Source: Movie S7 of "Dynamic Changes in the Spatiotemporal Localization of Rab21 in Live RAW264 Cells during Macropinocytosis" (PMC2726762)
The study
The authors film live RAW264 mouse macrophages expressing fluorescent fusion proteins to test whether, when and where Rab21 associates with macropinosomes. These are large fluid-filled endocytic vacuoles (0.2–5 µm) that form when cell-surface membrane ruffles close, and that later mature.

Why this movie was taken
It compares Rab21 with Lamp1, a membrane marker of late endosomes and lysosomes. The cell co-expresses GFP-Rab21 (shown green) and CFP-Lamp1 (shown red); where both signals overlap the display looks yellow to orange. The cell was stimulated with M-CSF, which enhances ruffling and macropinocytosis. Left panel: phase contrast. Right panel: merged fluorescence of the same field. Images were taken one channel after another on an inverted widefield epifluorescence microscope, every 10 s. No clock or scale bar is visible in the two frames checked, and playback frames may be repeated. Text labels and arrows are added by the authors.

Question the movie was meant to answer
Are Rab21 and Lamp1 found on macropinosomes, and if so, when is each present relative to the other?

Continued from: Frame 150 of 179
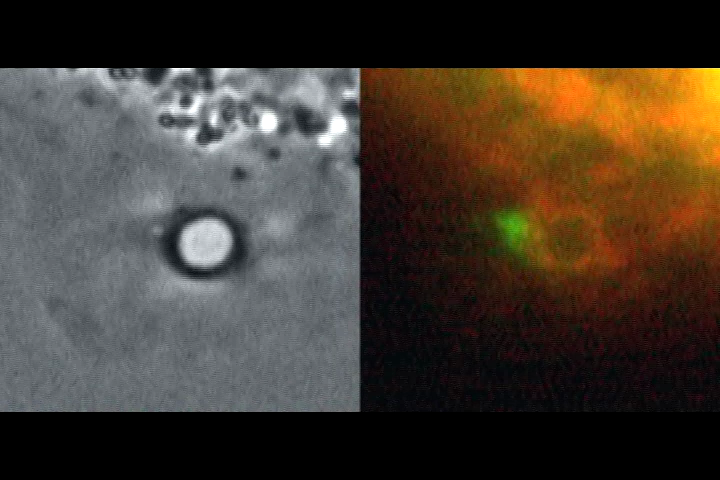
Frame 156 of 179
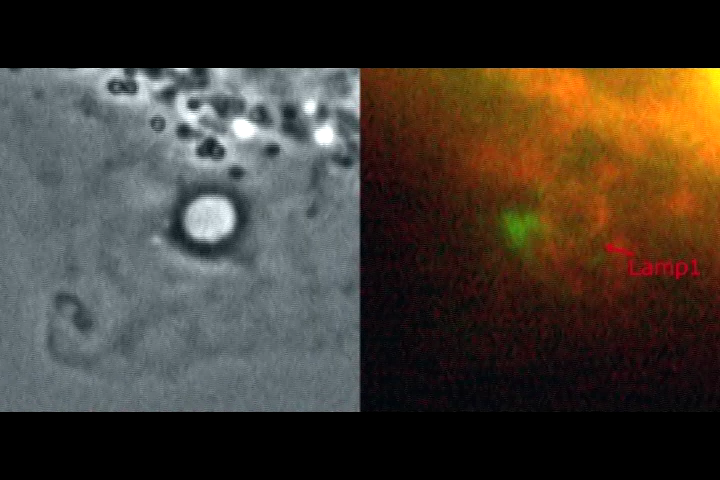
The macropinosome keeps Lamp1 on its membrane as it moves toward the lysosome-rich cell body, while Rab21 on its membrane falls further. The Lamp1 ring, marked by the authors, is fainter and more uneven than before but travels inward with the vacuole and is clearest on the side away from the Rab21 patch. This favours membrane-bound Lamp1 over stray background, although cell-body haze blurs the inward side. The lumen is again slightly smaller, and its outline now covers about two fifths less area than when a Rab21 ring first appeared. The vacuole has therefore lost much of its fluid by the time it is Lamp1-positive, most of it before Lamp1 was evident.

The remaining Rab21 patch dims and hardly moves as the vacuole slides past, so it now lies at the vacuole's outer flank. That weakens my earlier picture of a firmly attached tubule. The patch lies near a tiny phase-bright dot, so Rab21 may be on a separate small vesicle, but budding was not seen. The inward shift is the largest so far, so images may again have been skipped.

Farther out, a thin curled ruffle has appeared in the lamella without clear Rab21, so ruffling continues as this vacuole matures.

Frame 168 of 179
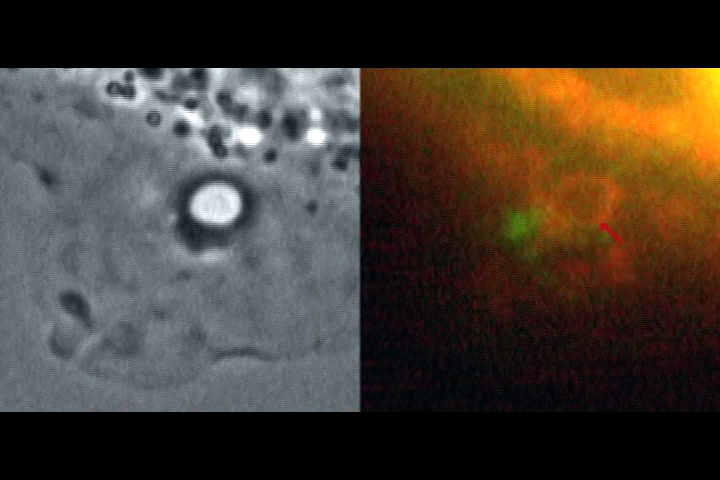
The macropinosome has consolidated its late identity: Lamp1 now outlines nearly its whole membrane, while Rab21 stays off most of it. The Lamp1 ring sharpens first, then travels with the vacuole toward the cell body around a darker lumen. This strengthens the case for Lamp1 in the limiting membrane, probably supplied by late endosomes or lysosomes, although no fusion is visible and sharper focus may contribute.

The lumen flattens and shrinks slightly as a dark bulge grows on its outer flank. The bulge could be an attached dense compartment or membrane gathered as fluid leaves. A faint Lamp1-biased signal lies near it, but a shared membrane is not resolved.

The Rab21 patch dims and stays nearly still, whereas the tiny phase-bright dot moves with the vacuole. That weakens my suggestion that the dot carries Rab21.

Farther out, the curled ruffle compacts into a dark knob and new folds appear without clear Rab21, so ruffling alone does not ensure its recruitment.

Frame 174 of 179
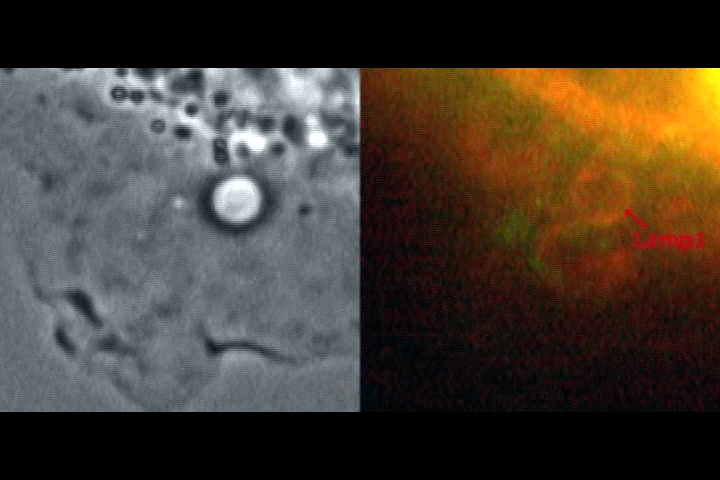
The macropinosome keeps its late, Lamp1-positive identity as it moves on along the edge of the cell body, while the Rab21 patch it left behind loses more than half its strength. Its lumen springs back from flattened to round with about the same area, just as the dark bulge on its outer flank disappears. The bulge was therefore probably a neighbouring compartment or fold pressing on it, rather than membrane gathered as fluid left.

Lamp1 still outlines the vacuole about as strongly as before. The Lamp1-biased signal that lay beside the bulge now reads as a curved, nearly closed band, larger than the vacuole and touching its outer side, around the place the bulge occupied. It has no matching phase-bright lumen. It may be the neighbouring compartment itself, a tubular lysosome or a collapsed vacuole, but fusion is not visible.

A dim Rab21 patch remains where it was while the vacuole has moved away, consistent with protein leaving those membranes, though focus could contribute. A short Rab21-biased streak lies at the outer end of the Lamp1 band. The order in this cell, Rab21 first and Lamp1 later, holds. At the margin, M-CSF-stimulated ruffles fold into sharper dark crescents, still without clear Rab21.

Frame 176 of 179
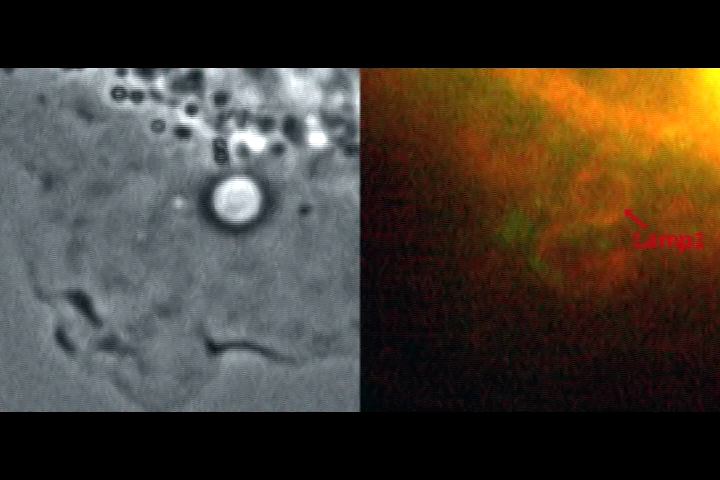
The macrophage shows no visible change here. The macropinosome, its Lamp1 ring, the curved Lamp1 band beside it, the dim Rab21 patch left behind and the marginal ruffles are all exactly where they were. Because even the ruffles and cell-body granules are still, this is one exposure held on screen, so it says nothing about whether the Lamp1-positive state is stable.

The Rab21-biased streak at the outer end of the Lamp1 band could be a mixed endosomal tubule, or a fringe caused by movement between channel exposures. Neither it nor the patch outlines the macropinosome, so the order of Rab21 first and Lamp1 later still holds for its limiting membrane, while what becomes of the displaced Rab21 stays open.

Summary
The M-CSF-stimulated macrophage folds actin-driven ruffles into cups that trap medium. The resulting macropinosome then shrinks and changes membrane identity as it moves inward. Each image is held for six frames, so six frames are 10 s if no image was skipped. Jumps at frames 18 and 54, and perhaps at 150, 156 and 174, make longer times minimum values.

In frames 1–48, ruffles rearrange around several spaces, with diffuse Rab21 and no complete marker ring. Frame 18 follows a probable gap, with a field-wide rise in Lamp1 brightness that is not biological. Another jump at frame 54 probably shows the same cell later. One cup rounds up from frame 60 and carries a faint Rab21 ring by frame 72. By frames 90–126 the neighbouring folds collapse and the vacuole slides free, keeping Rab21, so it has probably sealed. Lamp1 appears on its far rim from about 114–126, is clear there at 138–144 while Rab21 is undiminished, and forms a ring by 150. Rab21 falls by about a third at 150 and is off most of the membrane by 168. The Lamp1 ring persists to 176 as the vacuole nears the cell body. Its visible lumen area falls by about a quarter from frame 72 to 108, pauses to about 126, then falls again to just over half the starting area by 174.

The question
Yes for one macropinosome. Both proteins are found on it, Rab21 first and Lamp1 later, with an overlap. Rab21 outlines it from about frame 72 to 144. Lamp1 builds up on it from about 114–126 and outlines it from 150, most convincingly at 168. The markers therefore overlap for roughly 20 s at the least, by the clear frames 138–144, and perhaps a minute if the first faint arc counts. Leakage of Rab21 light into the Lamp1 channel is unlikely, because a nearly equal Rab21 coat at 72–84 gave almost no Lamp1 outline; cell-body haze may still add to the ring. The movie does not show whether Rab21 arrives before or after closure, fusion delivering Lamp1, or how fast Rab21 left, since the step into 150 may hide skipped images. A vacuole at the edge before frame 54 loses about a quarter of its Rab21 while a Lamp1 arc grows beside it, which is suggestive but not a reliable second case.

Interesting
First, much of the shrinkage comes before Lamp1 is evident. Osmotic loss of sodium and chloride shrinks macrophage macropinosomes and helps vesicle budding (PMC9203271), so fluid loss may begin in the Rab21 stage. Confidence is moderate, because outline area is not volume. Three-dimensional imaging of both markers with blockers of those channels would test it.

Second, Rab21 concentrates in a projection beside the vacuole (frames 90–144), which hardly moves as the Lamp1-positive vacuole slides away (150–176). It may be a recycling tubule or vesicle, or a separate structure that only touched the vacuole. Confidence is low, since budding was not seen. Fast confocal imaging with photoactivatable Rab21 and a sorting-nexin marker would test this.

Third, late ruffles form without clear Rab21 (156–176), whereas the cup acquired it. Recruitment may need cup maturation or closure rather than ruffling. Confidence is low to moderate, because thin ruffles could hide weak signal. A membrane-marker ratio and a dye-exclusion test of closure would separate these stages.

Fourth, a Lamp1 band beside the vacuole (partly visible from about 162, clear at 174) surrounds the place of a passing dark bulge. It may be a neighbouring late compartment exchanging material by brief fusion. Confidence is low. Preloading lysosomes with dextran and following its transfer in three dimensions would test it.

